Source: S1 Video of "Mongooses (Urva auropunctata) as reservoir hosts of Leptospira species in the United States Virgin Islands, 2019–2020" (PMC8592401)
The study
The authors live-trapped small Indian mongooses (Urva auropunctata) on St. Croix, St. Thomas and St. John, U.S. Virgin Islands, and tested blood and kidneys for Leptospira, the bacteria that cause leptospirosis, by serology, fluorescent antibody test, real-time PCR and culture.

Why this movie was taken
It documents the culture arm of the study. A kidney was removed aseptically in the field, shipped in Hornsby-Alt-Nally (HAN) medium, macerated, diluted and inoculated into culture media; HAN tubes were kept at 37°C in 3% CO2 and tubes were observed for up to six months. The movie shows material from one mongoose kidney culture in HAN medium after inoculation, single panel, labelled 40X (objective or total magnification not stated). No stain or fluorescent marker is mentioned; the bright-on-dark look suggests dark-field, but this is not stated. The animal, island, time since inoculation, liquid or semisolid HAN, frame interval and scale are not given; no clock or scale bar is visible in the supplied frames.

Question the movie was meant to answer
What, if anything, is present in the inoculated medium, and what do its shape and behaviour look like?

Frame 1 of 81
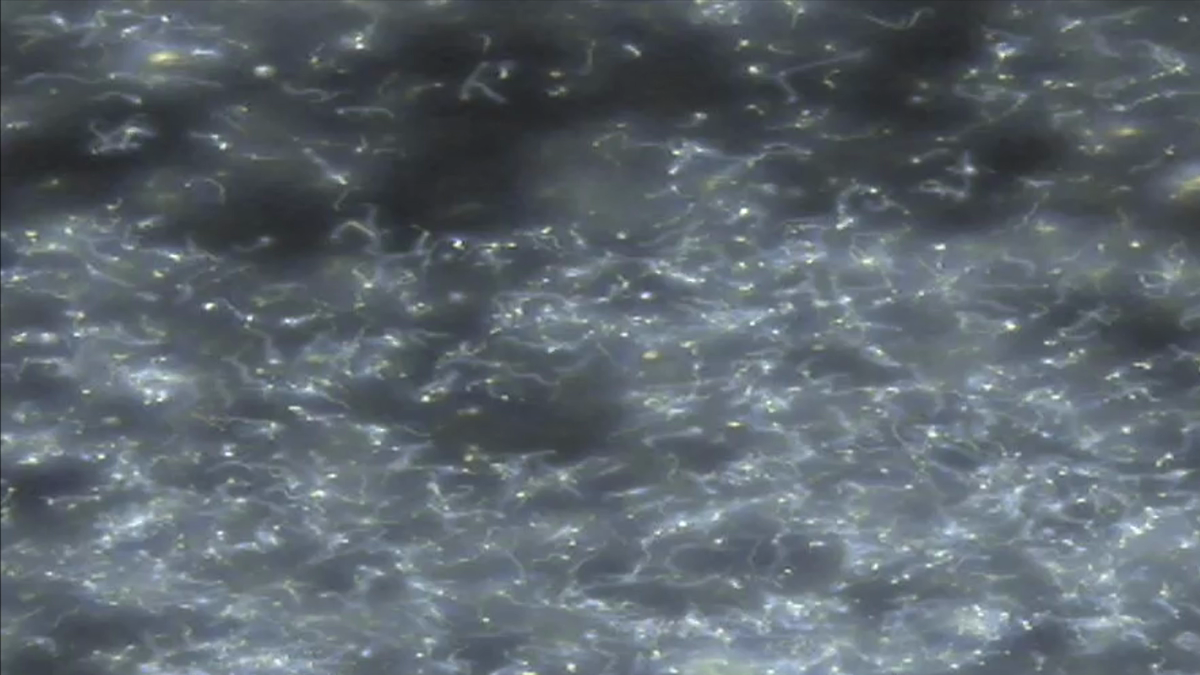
A mongoose kidney culture is being checked for living bacteria that grew out of the tissue, and this sample is crowded with thin, flexible-looking filaments that are probably spirochetes. In carrier mammals, leptospires colonise the proximal renal tubules and are shed in urine, so macerated kidney can seed a culture; HAN medium supports these slow growers at 37°C. From other work, a leptospire is a tightly coiled cell about 0.1 µm thick and 6–20 µm long. One periplasmic flagellum anchored at each end turns the body, bending the ends into hooks or spirals and driving the cell through liquid or gel. Such thin cells show up mainly by scattered light, as in dark-field.

Here the filaments lie singly where the population is sparse, some straight, others bowed or hooked, and merge into a dense meshwork elsewhere. That abundance suggests growth rather than a few carried-over cells, though time since inoculation is unknown. The bright points could be filaments seen end-on, curled ends, rounded cells, or kidney and medium particles. The fine coils are not resolved, and shape alone cannot identify the species or exclude other filaments. The coming frames test whether these filaments bend, spin and travel under their own power, or merely drift.

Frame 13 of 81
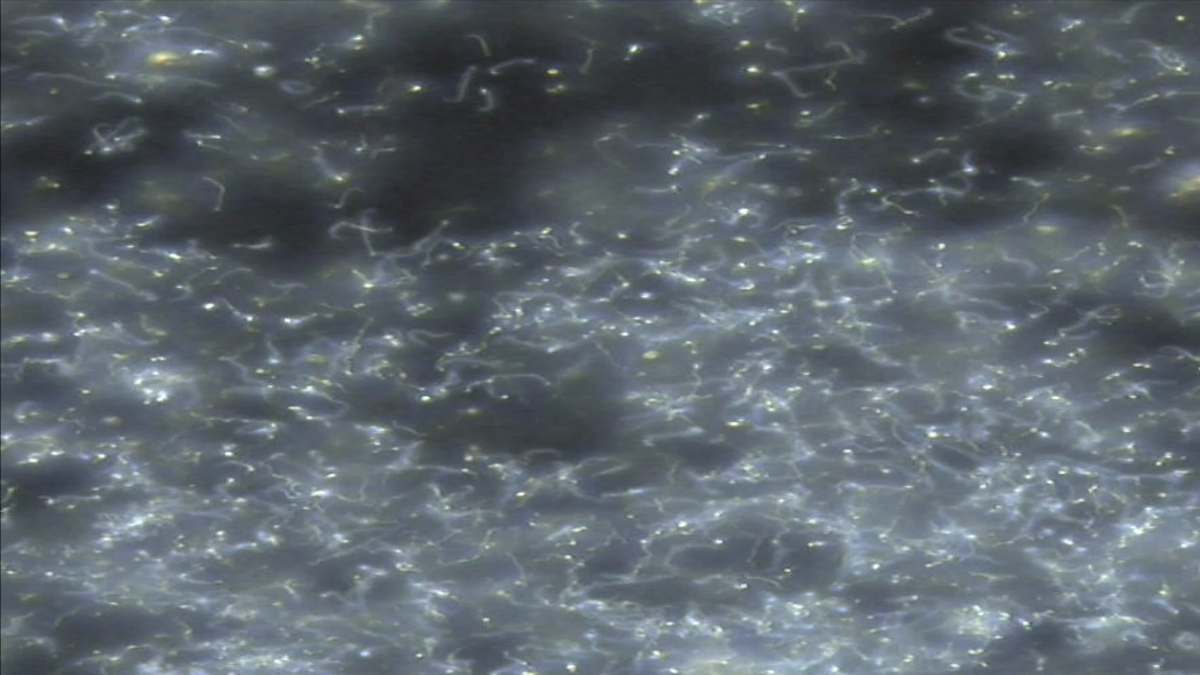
The filaments reshape and turn individually while the dense mat around them holds its place, which argues against bulk flow and favours movement generated by the cells. In the sparse gaps, an arc-shaped filament sharpens into a bent hook, another flattens its curve, and an overlapping group opens from an arch into a cross. Nearby, a branched-looking figure resolves into separate short filaments, so it was overlapping cells rather than true branching.

Most filaments followed here stay close to where they started. In leptospires, periplasmic flagella at the two ends can turn the body without net travel when the ends work against each other; crowding, attachment or a gel-like medium could also hold cells back. That mechanism is probable, because neither coils nor rotation is resolved, and Brownian motion could contribute to bending and turning. Many bright points keep their positions, so some may be particles or attached cell ends. Sustained, directed travel would be stronger evidence of swimming.

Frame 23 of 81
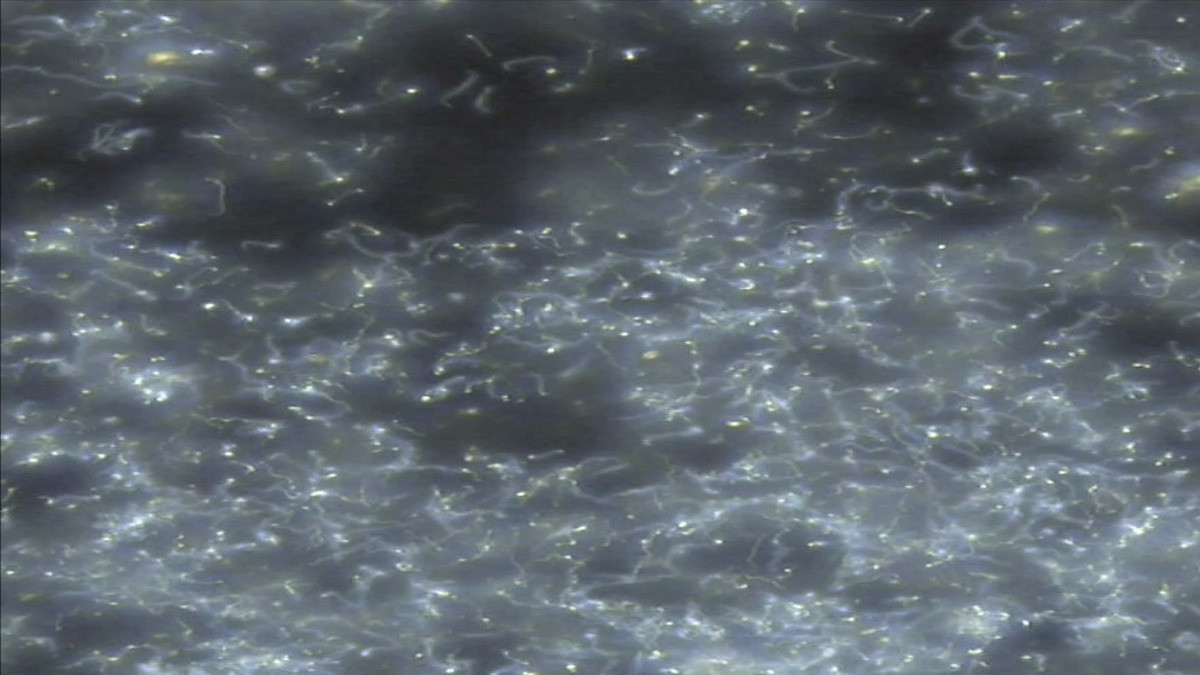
Most filaments keep changing shape without travelling, as expected of spirochetes working their ends while held nearly in place, but one cell has now started to move lengthwise. It lies in the gap beside the group that had looked branched, where it uncurled from a compact shape in the earlier frames. Since then both its ends have advanced the same way, by about a third of its visible length, while the neighbours it leaves behind do not follow. That favours slow swimming or creeping over a passing current, though so short a path is weak evidence.

In another gap, one hooked cell passes through an S and a C, then straightens along its middle while keeping a bent tip; by now both ends are bent. Changing ends on a steadier mid-body would fit leptospires, whose ends in other work form a hook or a spiral according to the sense in which they gyrate (PMC8837006). A short neighbour goes from nearly straight to arched, back to straight, and arched again, so it may be flexing, or a curved cell may be rolling.

The crossed group holds its cross at first, then folds into a low arch, again suggesting overlapping, separately moving cells. The mat keeps its layout. Thermal bending could still explain the flexing in place.

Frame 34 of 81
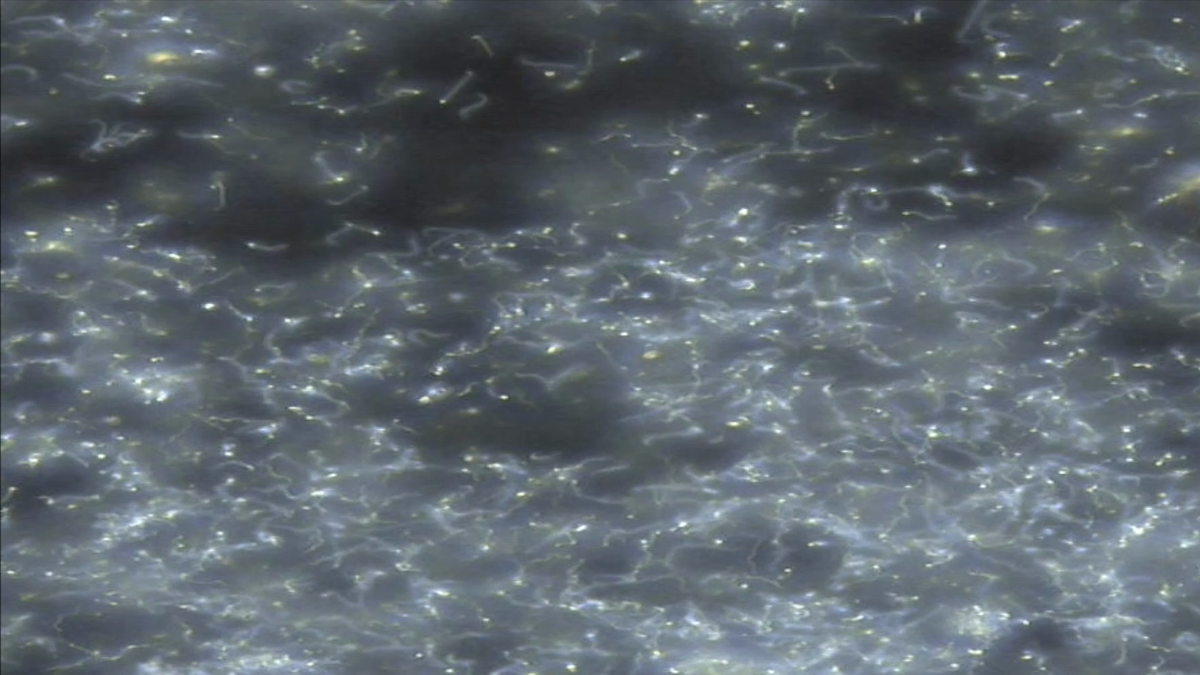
One filament keeps travelling lengthwise across the gap, which makes movement generated by the cell itself more likely. It gains about another third of its visible length in the same direction and begins to pass over stationary bright points and an upright filament. Two side-by-side cells just behind it do not follow. A steady advance along the cell's own axis is hard to get from thermal jostling, although a small local current is not excluded.

Those paired cells flex or roll independently in their own places. One is bent at both ends, then becomes nearly straight, while the other goes from a hook to an S, straightens, and bends into an S again; a shared current should turn such close neighbours alike. Elsewhere, a short cell curls from almost straight into a deep arc and reopens, and a looped cell near the gap's far edge opens into an arch, then looks straight.

Probably the flagella are rotating hooked ends; a hook would look bent side-on and straight edge-on. Bright points now sit at several cells' tips, so some are likely cell ends turned toward the viewer, though attachment is possible. Apart from the traveller, most cells followed stay put. In leptospires with the same end shape at both poles, the cell rotates without net migration (PMC8837006), which fits this; restraint would too.

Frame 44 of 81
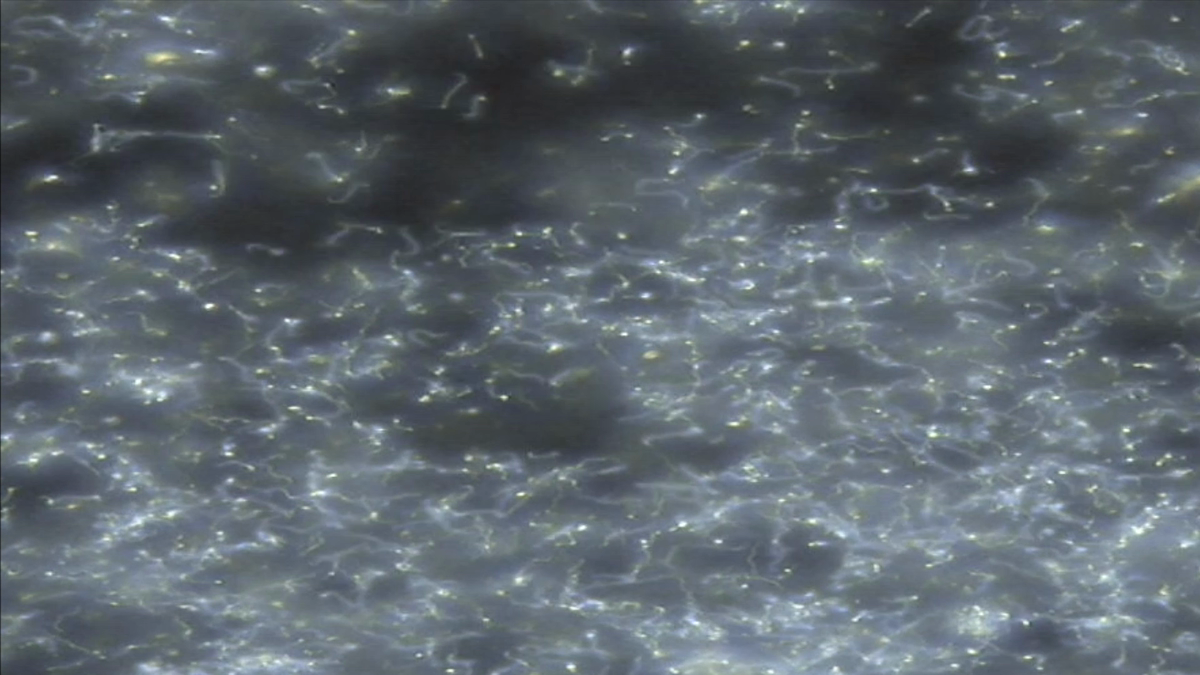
The tangle in the sparse gap shows how far filaments that stay within a small territory can extend. They spread briefly, fold back into a compact knot, then open again, leaving a long, nearly straight line that reaches a neighbour's bright tip. That neighbour was already a short filament pointing at the tangle, so the line is probably two cells aligned end to end rather than one that suddenly lengthened. Growth or division is unlikely in a change this abrupt and reversible.

Below that line, a single cell seems to become caught. A bright point has brightened beside its body while the cell shifts lengthwise by less than half its length; its own lower tip is at first separate from the point, then bends under it. The point could be a particle or another cell's end, and the bend around it suggests adhesion or entanglement.

Along the mat's edge, a short cell bends, flattens and becomes S-shaped again, while another goes from an arc to a straight rod to a loop and then an S. Such out-of-step cycles fit flagella bending and turning the ends, though rolling or thermal bending could contribute. In the other gap, the travelling cell continues in the same direction, overlapping bright points and an upright filament, so not every cell here is held. The mat keeps its layout.

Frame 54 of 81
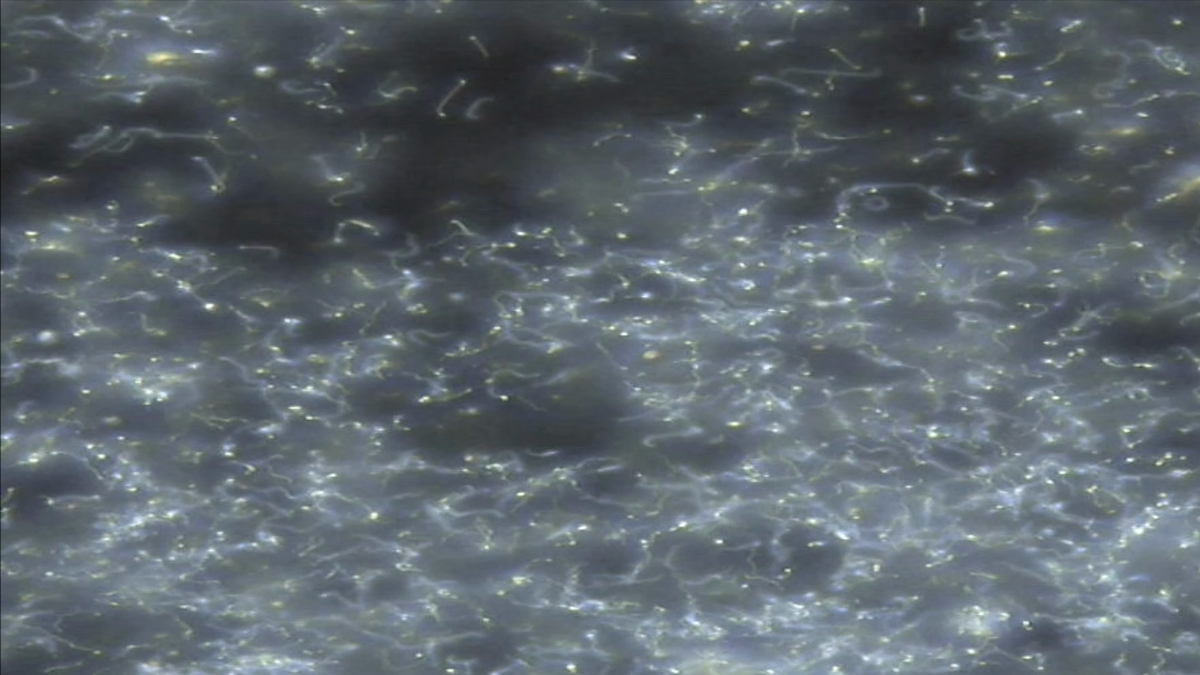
At least one filament now behaves like a cell held near one end, which favours attachment or entanglement as a reason some cells stay put. In the gap, a short cell keeps its lower end curled around a bright point that does not move, while its body hooks, straightens and finally tilts, swinging the opposite end toward the tangle. A tethered leptospire would probably move this way, with torque from its periplasmic flagella turning the body around the held region, although thermal motion could also swing a tethered filament.

The tangle next to it contracts from a fan into a knot, then loosens into separate looping strands, while its long line still ends at the same bright tip. At the mat's edge, a short cell goes from arc to S to a nearly straight body with one bent end. Across the gap, a nearly straight line becomes a smooth arch beside a small ring, probably a curled cell.

The travelling cell in the neighbouring gap behaves differently: its leading end emerges beyond the upright filament it was crossing and keeps advancing. Free and held cells therefore lie close together, as expected if local contacts rather than a loss of motility stop the others. The mat keeps its layout.

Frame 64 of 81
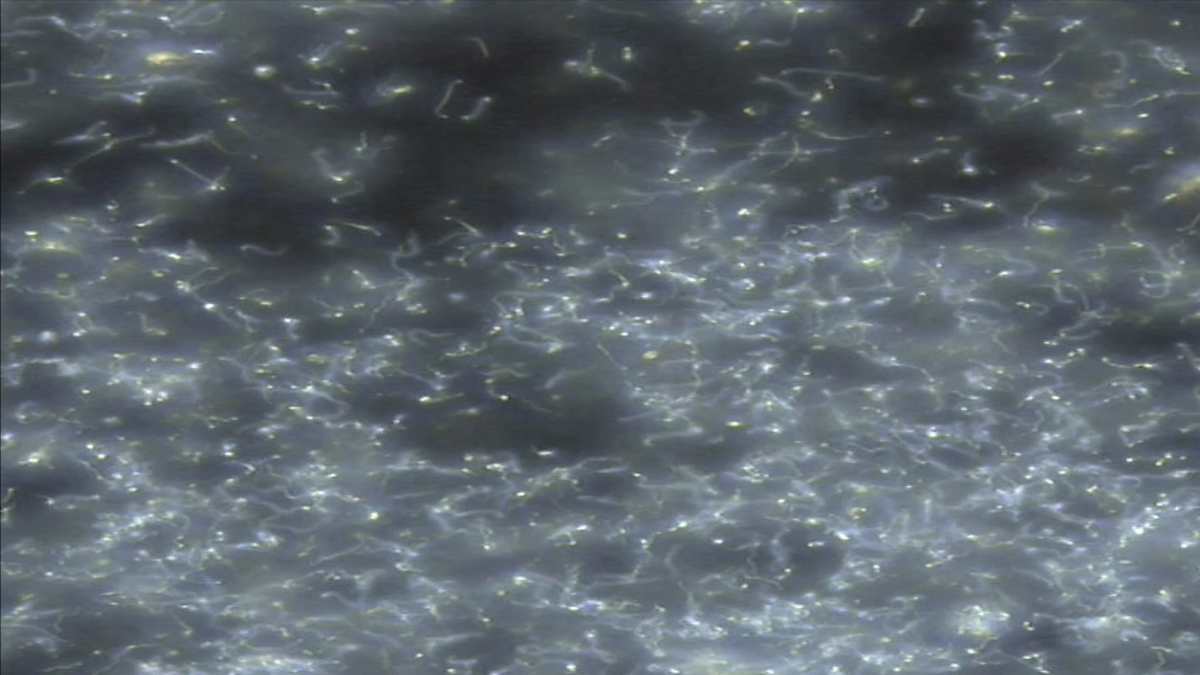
The held cell in the gap repeats its movement, which strengthens the case for tethering. Its lower end remains curled at the fixed bright point while the free body hooks again, then straightens and tilts further toward the tangle. Probably the flagellum at the free end bends and turns that pole while adhesion or entanglement holds the other; thermal swinging remains possible.

The tangle's loops unfold into separate strands, and its long line finally breaks into differently angled filaments, supporting several aligned cells rather than one long one. Across the gap, the broad arch comes away from the neighbouring group and quickly folds into a compact loop. At the mat's edge, a short cell goes from one bent end to straight, to a hook, to an S.

Two cells give signs of net movement. The traveller's leading end moves on past the upright filament, continuing its course. Below the arch, a wavy cell that had crept sideways over the earlier frames abruptly slips back by nearly half its length. In other work, leptospires reverse more often in viscous media or when one end is inserted in gel (PMC7434897, PMC8837006), so this may be a reversal, although rolling or release from a contact could look similar. The mat keeps its layout.

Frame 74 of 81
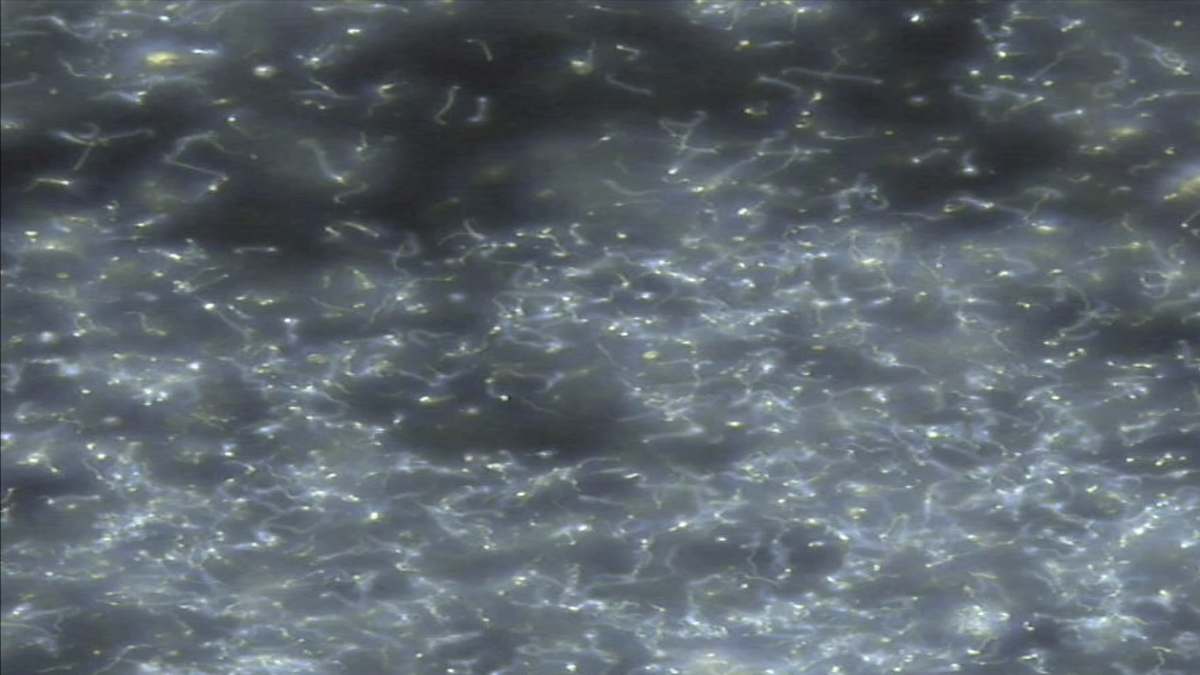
Some cells keep bending about held positions while one has completed a passage through its neighbours, so restraint and travel coexist in this population. The travelling cell has now cleared the upright filament and bright points and lies beyond them as a separate, gently bent filament, still edging forward. Its steady course along its own axis, while the pair it left behind stayed back, is best explained by slow active movement.

Near the sparse gap's edge, one cell begins as a broad hook, straightens, then becomes wavy, while its bright lower tip barely moves. Probably its free pole is being turned by a flagellum against a held pole, although thermal bending could add to this.

At the mat's edge, the S-shaped cell flattens into a short, straight rod with bright ends. A cell with bent ends that rolled edge-on would look like this, because each end would point partly toward the viewer and scatter strongly, so this supports rolling as part of the shape changes.

Nearby, the cell held at the bright point and the curved filament above it come to meet in a zigzag; they began visibly separate, so this is overlap or contact, not growth. The mat keeps its layout.

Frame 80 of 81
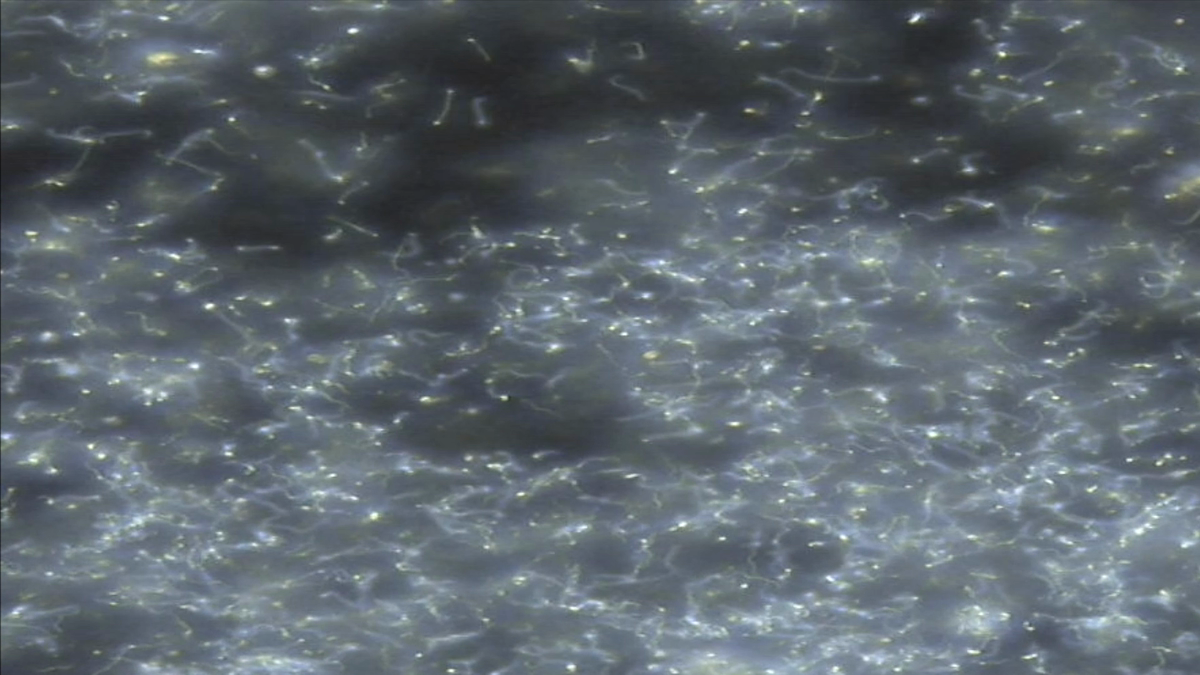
The cells repeat their shape changes in place to the end, as expected of live spirochetes turning their bent ends. At the mat's edge, the cell that had flattened into a rod becomes a wavy, S-like curve, then returns to a bright-ended rod in almost the same position. This cycle supports rolling of a bent body, probably flagellum-driven, and shows that its straightness was not lasting stiffening. Its neighbour briefly arches, then straightens. In the gap, the paired cells again act separately: the hooked one straightens and shows a bright tip, while its straight partner curls into a C and then largely reopens. A farther cell, folded at first, opens into a J and folds again into a bracket.

The traveller remains beyond the cells it passed, with little further advance. The final frames repeat one picture, so their stillness says nothing about the cells stopping. The zigzag pair stays in contact, and the mat keeps its layout.

Overall, the culture contains abundant, flexible, probably motile spirochetes consistent with *Leptospira*. Most work their bodies in place, while one clearly followed cell travelled about two of its visible lengths. Its speed cannot be given without a frame interval, and species identification needs PCR or sequencing.

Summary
The mongoose kidney culture holds a dense population of thin, flexible filaments, probably leptospires. In other work, one periplasmic flagellum at each pole of a leptospire bends and turns that end; unlike ends (one spiral, one hook) drive swimming, whereas like ends rotate the cell without net migration (PMC8837006). Real time is unknown and many frames repeat the one before, so frame numbers give order rather than time.

At frame 1, filaments lie singly in sparse gaps and merge into a mat elsewhere. By frames 13–34, single cells cycle through hooks, S and C shapes and straight forms, while close neighbours change independently. From about frame 13 to frame 72, one cell moves lengthwise across a gap by about two of its visible lengths, passing other filaments while the pair beside which it started stays behind. Around frame 44, a tangle extends into a long line, which separates into differently angled filaments by frame 64, so several aligned cells are likelier than one long cell. From about frame 44, another cell stays curled at a fixed bright point and swings its free body. Between frames 61 and 65, a wavy cell slips back by nearly half its length. From 74 to 80, a mat-edge cell alternates between a rod and an S, consistent with a bent body rolling. Most cells probably generate torque while held or balanced in place, and a few move along.

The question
The movie answers the question partly. The inoculated medium contains abundant thin, flexible filaments with straight, bowed, hooked and S-shaped bodies, visible from frame 1 and followed best in the gaps at frames 23, 44, 64 and 80. They bend and turn independently, and at least one travels steadily along its own axis, which together make active motility likely; their shape fits spirochetes such as *Leptospira*. The travel is gradual and rare among the cells followed, its real speed is unknown, and a small local current or tow by neighbours is not fully excluded. Their abundance suggests growth, but no division is seen, and one movie without an inoculation time cannot show increase. Fine coils, flagella and rotation are unresolved, and thermal bending may contribute to the changes in place. Genus, species and purity need PCR or sequencing and subculture.

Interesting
1. One cell travels while its neighbours work in place (frames 13–72), and another creeps forward and then slips back (frames 61–65). Crowding, gel or contacts may restrain most cells, and reversals become more frequent in other work when one end enters gel (PMC7434897). Active travel is likely for the first cell; reversal is less certain for the second. Timed recording in liquid and gel, beside killed cells and flagellar mutants, would test this.

2. A cell seems to be caught at a fixed bright point and then swings about it (frames 44–64). The point may be debris, an adhesive spot on the glass or another cell's end. Holding is likely; active torque is less certain. Gentle flow and high-speed imaging would separate adhesion from entanglement and driven from thermal swinging.

3. The mat keeps its overall layout from frame 1 to frame 80 although filaments within it shift gradually, and cells in the gaps align or touch and later rearrange (the line at frame 44, the zigzag from 74 to 80). It could be an early biofilm-like aggregate, which leptospires form in other work with extracellular DNA in the matrix (PMC7293261), or simply settled, crowded or gel-held cells. Confidence in a biofilm is low. Matrix staining, optical sectioning and dilution or washing would separate these.

